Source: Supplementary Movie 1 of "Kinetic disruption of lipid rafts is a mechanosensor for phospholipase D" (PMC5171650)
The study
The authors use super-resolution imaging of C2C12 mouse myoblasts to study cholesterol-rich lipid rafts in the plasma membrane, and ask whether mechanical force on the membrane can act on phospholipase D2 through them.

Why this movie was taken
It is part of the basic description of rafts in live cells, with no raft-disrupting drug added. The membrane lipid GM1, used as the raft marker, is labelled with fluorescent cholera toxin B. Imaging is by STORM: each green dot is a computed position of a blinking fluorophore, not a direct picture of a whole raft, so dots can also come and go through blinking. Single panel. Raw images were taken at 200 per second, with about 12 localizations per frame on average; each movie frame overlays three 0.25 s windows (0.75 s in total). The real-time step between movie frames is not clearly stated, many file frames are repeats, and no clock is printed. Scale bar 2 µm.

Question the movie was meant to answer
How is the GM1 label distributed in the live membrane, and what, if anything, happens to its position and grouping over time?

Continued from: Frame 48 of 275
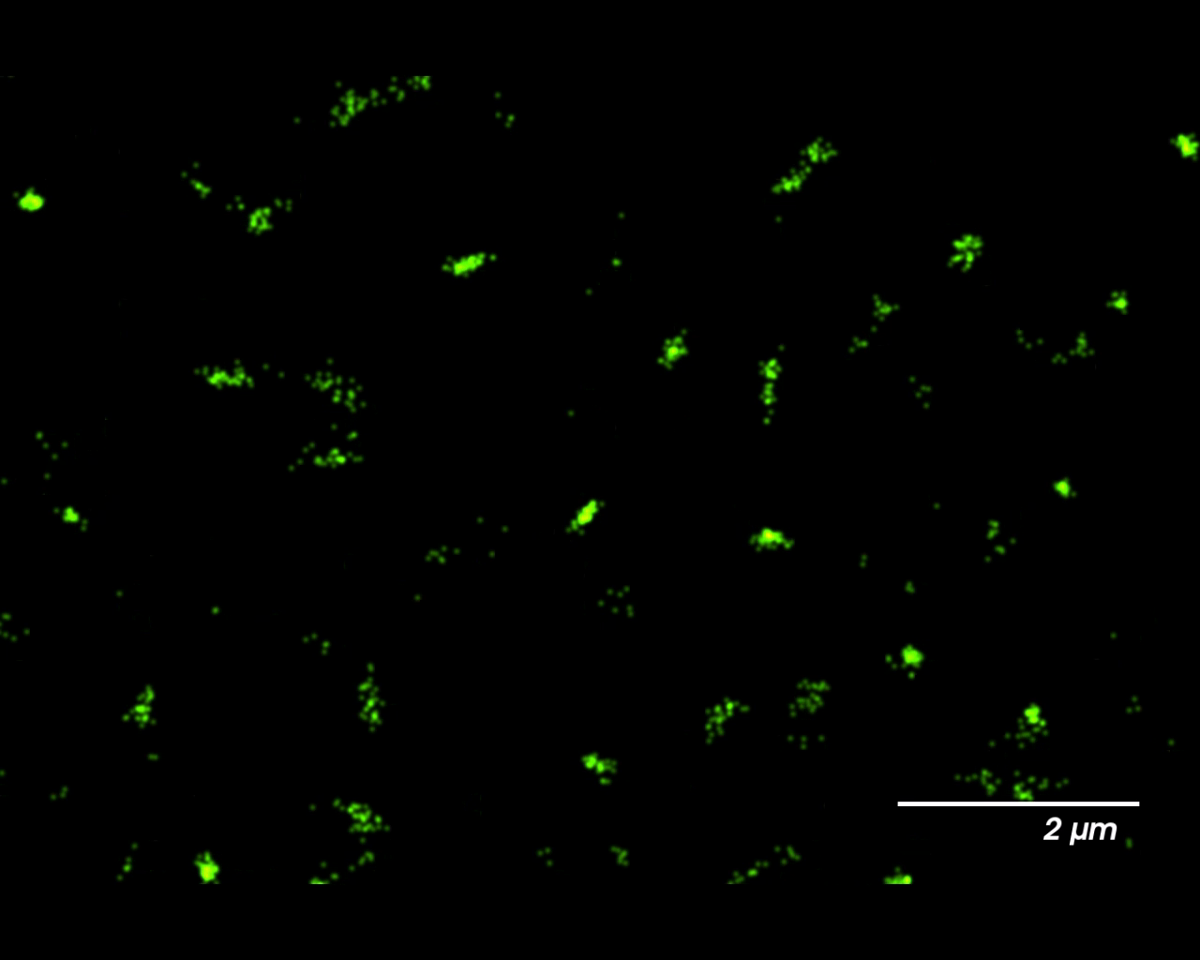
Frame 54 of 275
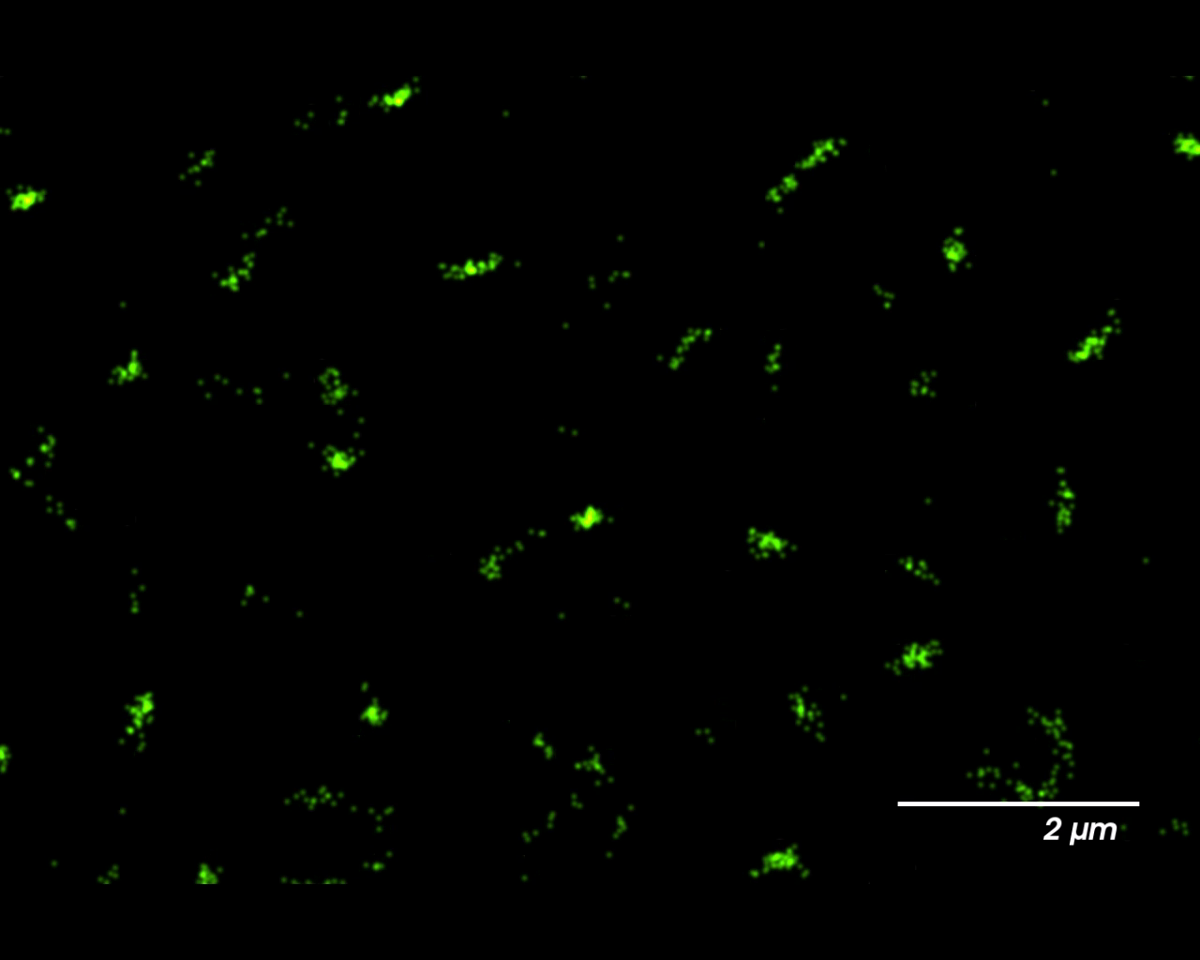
The myoblast's GM1 domains keep shifting label between nearby sites, but only some shifts show a route. At the upper left, a confined domain puts out a trail of dots, then the densest label lies about 0.5 µm below, leaving a thin tail toward the old position: escape, transit and recapture fit. Near the right edge, the change I read as a jump up and right now reverses: the lower site refills and tightens while the upper thins. Two fixed sites whose label lights up alternately explain this as well as one domain returning.

One of the two groups I read as products of splitting fades to a few dots while the other persists, so division is now less convincing.

The lower-right patch reopens into a loose arc, so trapping there was again brief, while a streak at the bottom condenses in place. The central domain stays put even as dots re-form a line beside it. Two neighbours at the left tighten but stay about 0.6 µm apart, so proximity does not lead to merger here.

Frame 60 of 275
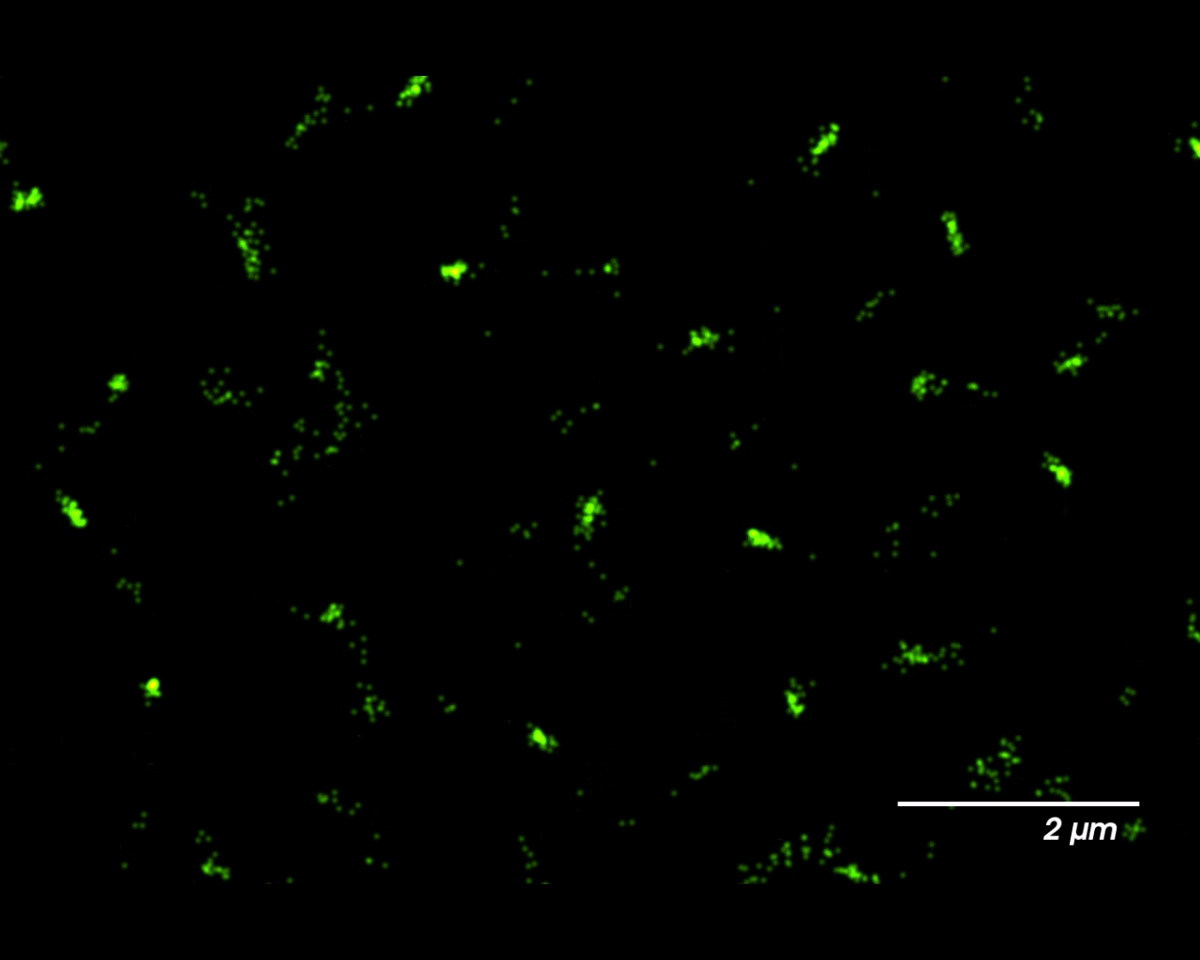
The myoblast's GM1 domains keep exchanging confinement for mobility, and at the left two neighbours now lose it together. The pair about 0.6 µm apart loosens into one shared cloud that stays dispersed. My conclusion that proximity does not lead to merger there was premature: their lipids may be mixing, although overlapping paths would look the same.

Below them, a compact domain holds its place while dots mark a route beside it. It then loosens as a group gathers about 0.9 µm away along that route, which suggests escape toward another trap, or a second domain arriving. The bottom domain follows a clearer sequence: it spreads into an arc, then tightens at one end about 0.6 µm away. Scattered label at the far left also condenses, and the upper-right streak shortens, so capture continues alongside escape.

The central domain finally stretches and trails dots downward, suggesting weaker confinement even at a long-held site, perhaps because its cytoskeletal or protein barriers fluctuate. Blinking could contribute to individual changes.

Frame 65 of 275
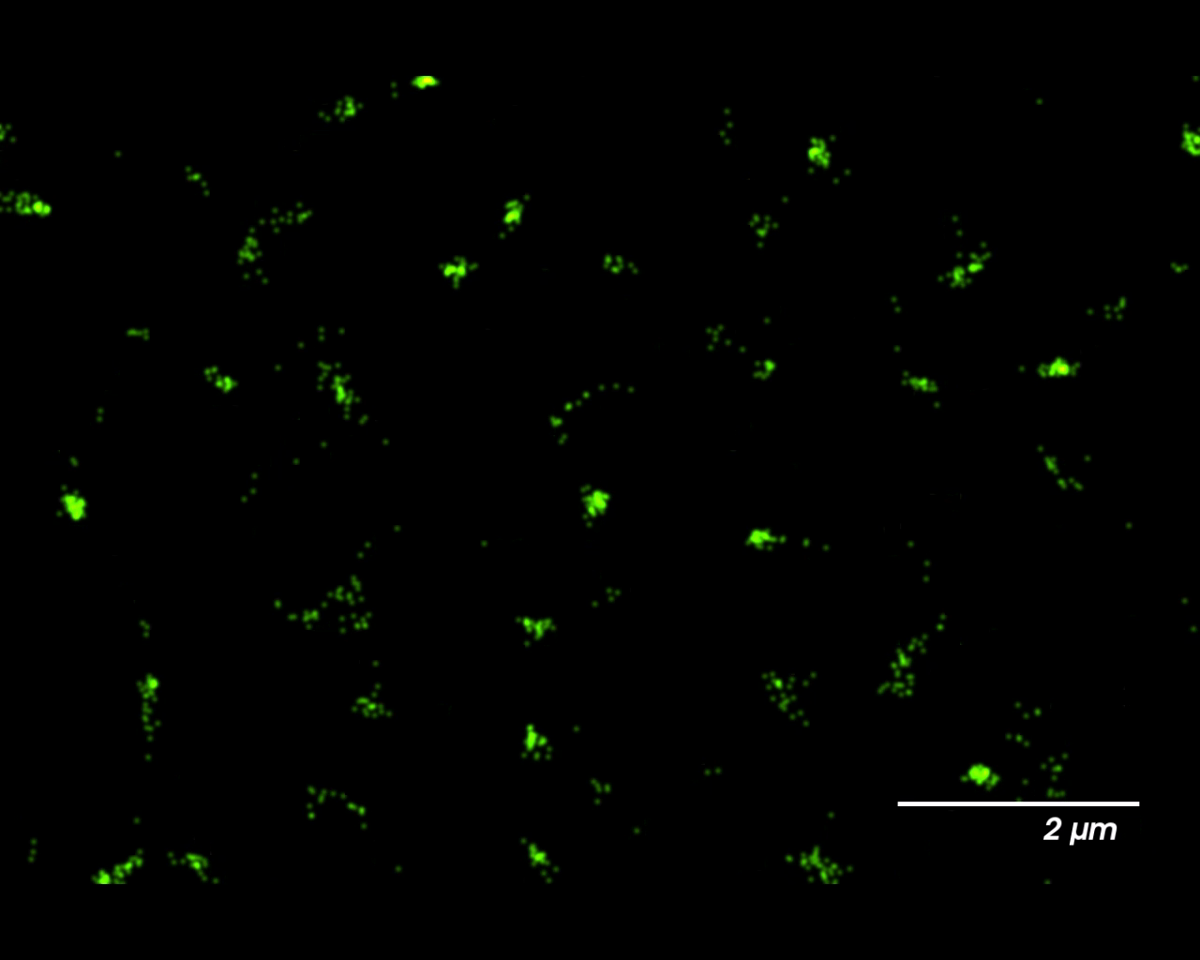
The myoblast's GM1 domains keep shifting, and the shortest shift shows its order best. At the upper right, a domain tightens while a few dots appear below it, then regroups about 0.35 µm lower in two loosely joined parts, which fits escape and recapture. Right of the top centre, another loosens and fades as a group forms about 0.6 µm away, with sparse dots between. That second site held its own group around frames 48 to 54, so a separate domain blinking on again is at least as likely as a hop.

The central domain re-tightens and loses its trail, so the weakened confinement I described was brief. A new group gathers about 1 µm below, perhaps from escaped label, perhaps a separate domain.

The shared cloud at the left contracts mainly into one elongated group. This is a possible merger, but one partner may simply have dispersed or stopped blinking. Below it, the proposed escape is weaker than I suggested, since label persists at both sites.

The lower-right patch condenses again, supporting a recurrent trap, while a confined right-hand domain thins to a few dots.

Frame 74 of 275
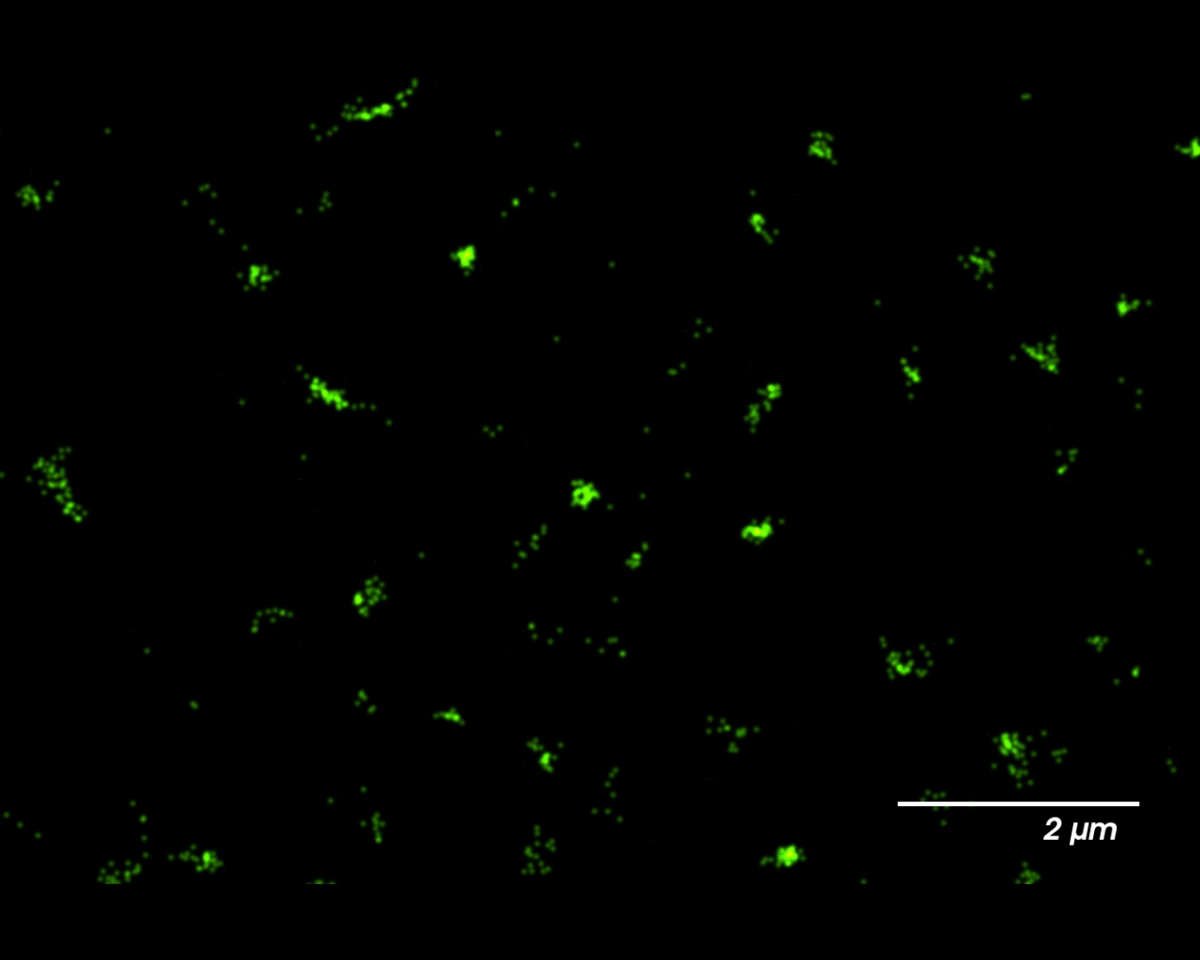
The myoblast's GM1 domains show a candidate for a merger. Near the top edge, a compact group and a neighbour about 0.7 µm away, lying at the limit of the imaged area, become linked by a continuous streak, whose densest part then settles between them. Their lipids may be joining, but a single domain shuttling between two traps would look alike, the neighbour is only partly in view, and label has formed streaks here before.

Left of centre, an elongated group breaks into three loose clumps, then regathers as one tight streak. Clumping along a line therefore need not mean division; one domain may be exploring a path.

The lower-right domain escapes in order: it stretches toward the loose patch beside it, spreads out, then partly tightens about 0.4 µm from its old site. The far-left domain, long confined, is only at the loosening stage. The central domain holds its position, but the group that had gathered below it disperses, so that capture was brief. Of two neighbours above it, one thins while the other tightens, through transfer or blinking.

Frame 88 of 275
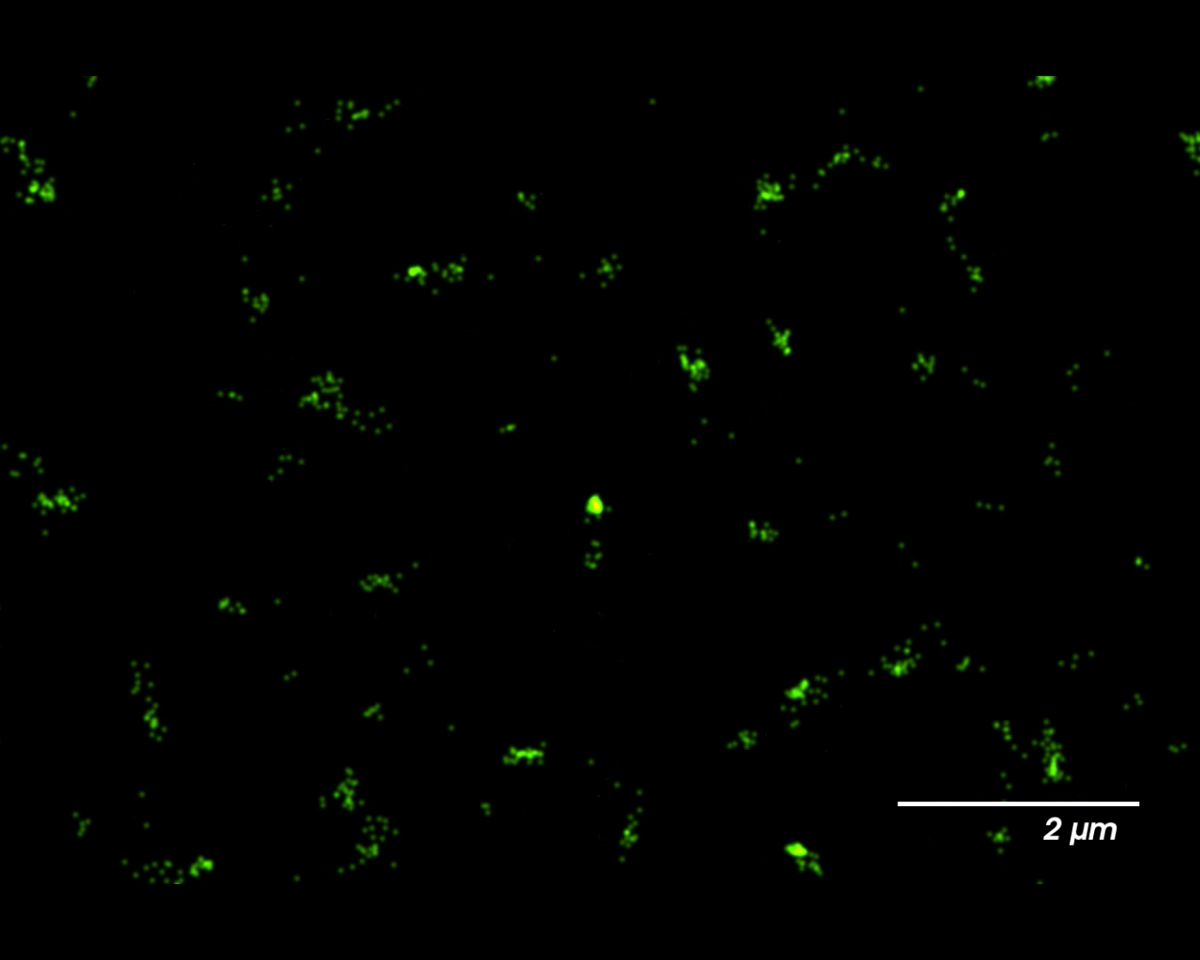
The myoblast's GM1 domains show that confinement can end abruptly even where it is tightest. Toward the upper right, a domain shrinks to a single dense spot, then loosens and opens into an arc of about 0.7 µm, now densest at the far end: escape with possible recapture. The centre-right domain, compact through most of the interval, drops within one step to less than half its label at the same place, so dark or bleached fluorophores fit there as well as dispersal. Nearby, a compact domain thins as a loose group about 0.7 µm below tightens, then both sites nearly empty. A hop followed by dispersal or two unrelated losses would look alike.

Above and right of the central domain, one site repeatedly gathers, spreads and regathers label within about half a micrometre, suggesting a leaky trap that keeps recapturing the same domain. The central domain itself tightens further while short trails reach first to one side, then below, so small amounts of label may exchange with a stable core.

The merger candidate near the top edge first tightens into one group, spreads, regathers, then thins to a sparse scatter and a small remnant. Its label fades rather than parting cleanly into two, so whether anything fused stays open.

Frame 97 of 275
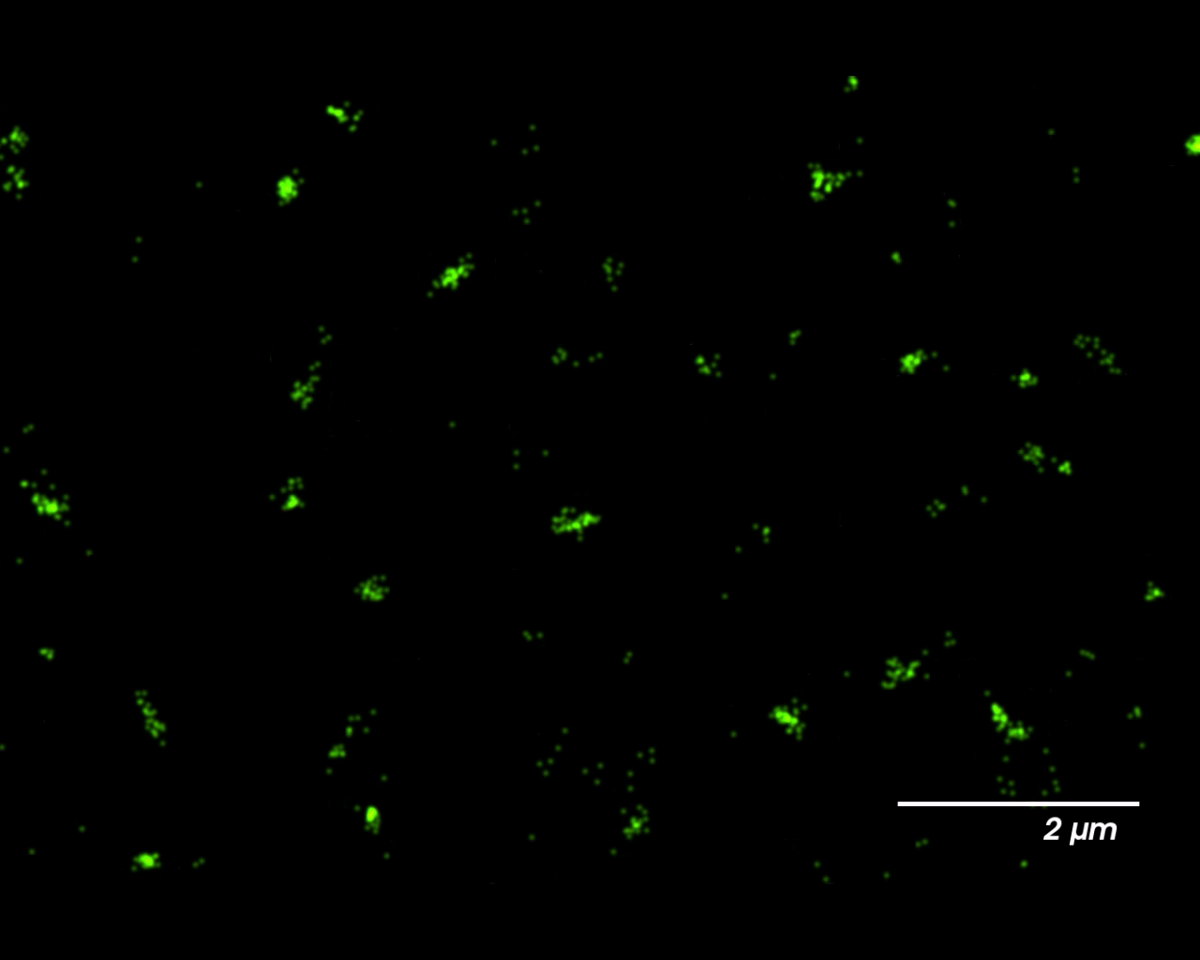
The myoblast's GM1 domains give a stronger merger candidate here. At the upper right, a compact group and its arc-shaped neighbour, about 0.7 µm apart, first become linked by dots. They then loosen into one continuous streak, and finally gather as a single tight group between the old sites. Coalescence fits this order, though one partner may have left or stopped blinking.

The central domain breaks its tight form into two adjoining parts, then becomes an elongated group of about 0.4 µm, so my "stable core" was too strong: this domain stays near its site but can reorganize inside it. The centre-right domain, present for most of the recording so far, empties completely before a few dots return at its site, with no trail leading away. At the lower left, a loose domain tightens at one end of its trail, only about 0.2 µm from its mean position, then loosens again, as within one confinement zone.

The lower-right patch disperses, then condenses toward a different edge, favouring a wider confinement zone over one fixed trap. Sparse label at the upper left also tightens and stays, while the long-held bottom domain fades to a few dots.

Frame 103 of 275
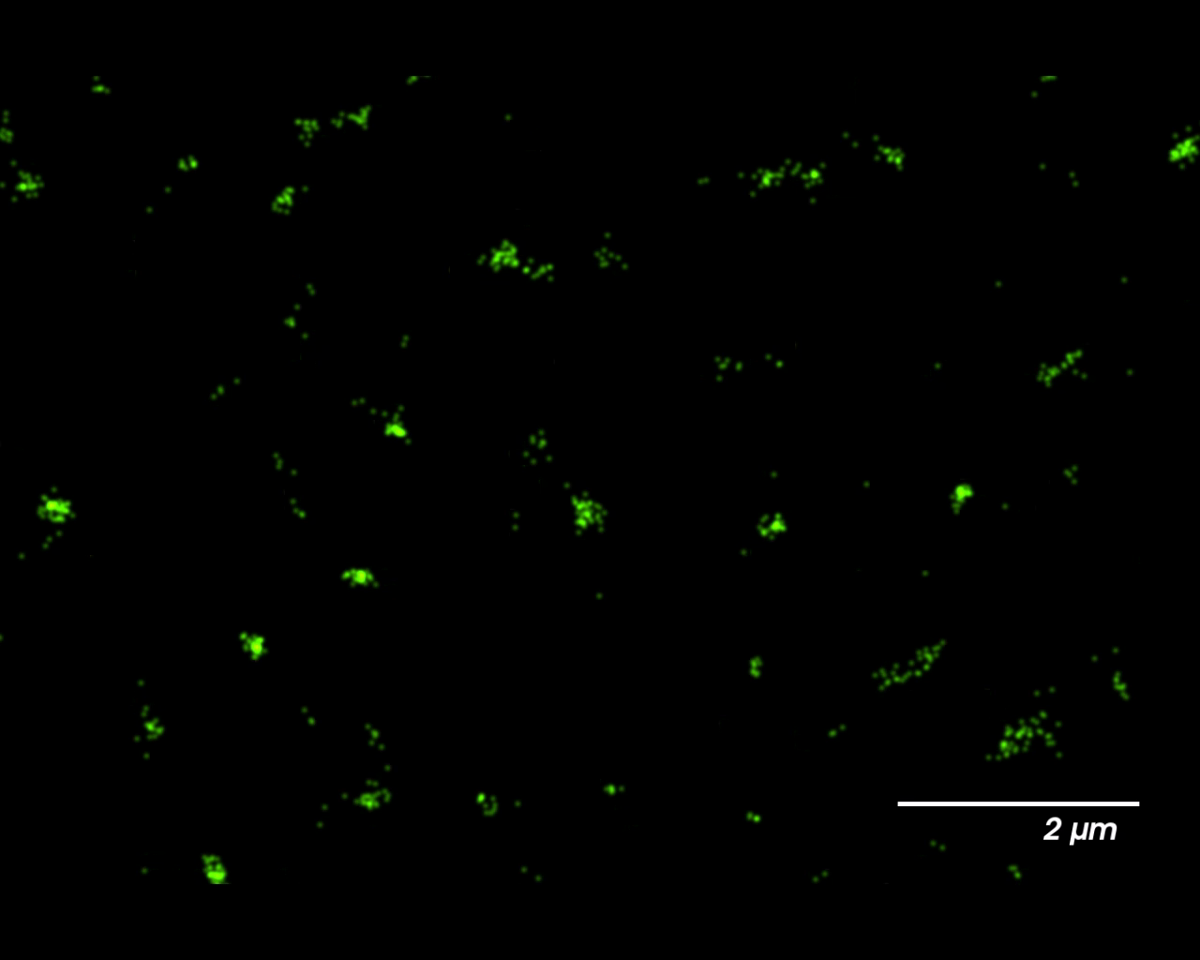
The myoblast's GM1 domains dissolve and re-form on the same short timescale, and the stronger merger candidate does not hold. The group at the upper right, which I read as coalesced, first stays compact, then opens into two linked clumps about 0.4 µm apart with a third group about 0.65 µm beyond; a single shuttling domain, or neighbours that only briefly overlap, now fits as well as fusion.

Above the central domain, an elongated group divides into two adjoining clumps, then gathers mainly at the farther one with a short tail, another sign that clumping need not mean lasting division.

Capture is clearest where sparse or absent label gathers loosely and then tightens, as at two sites left of the centre; arriving domains or renewed blinking could both do this. Meanwhile compact groups at the right and lower right thin almost to nothing. One domain at the lower left loosens to a sparse streak, then tightens within about 0.15 µm of its old site, probably within the same trap. The central domain also re-compacts locally.

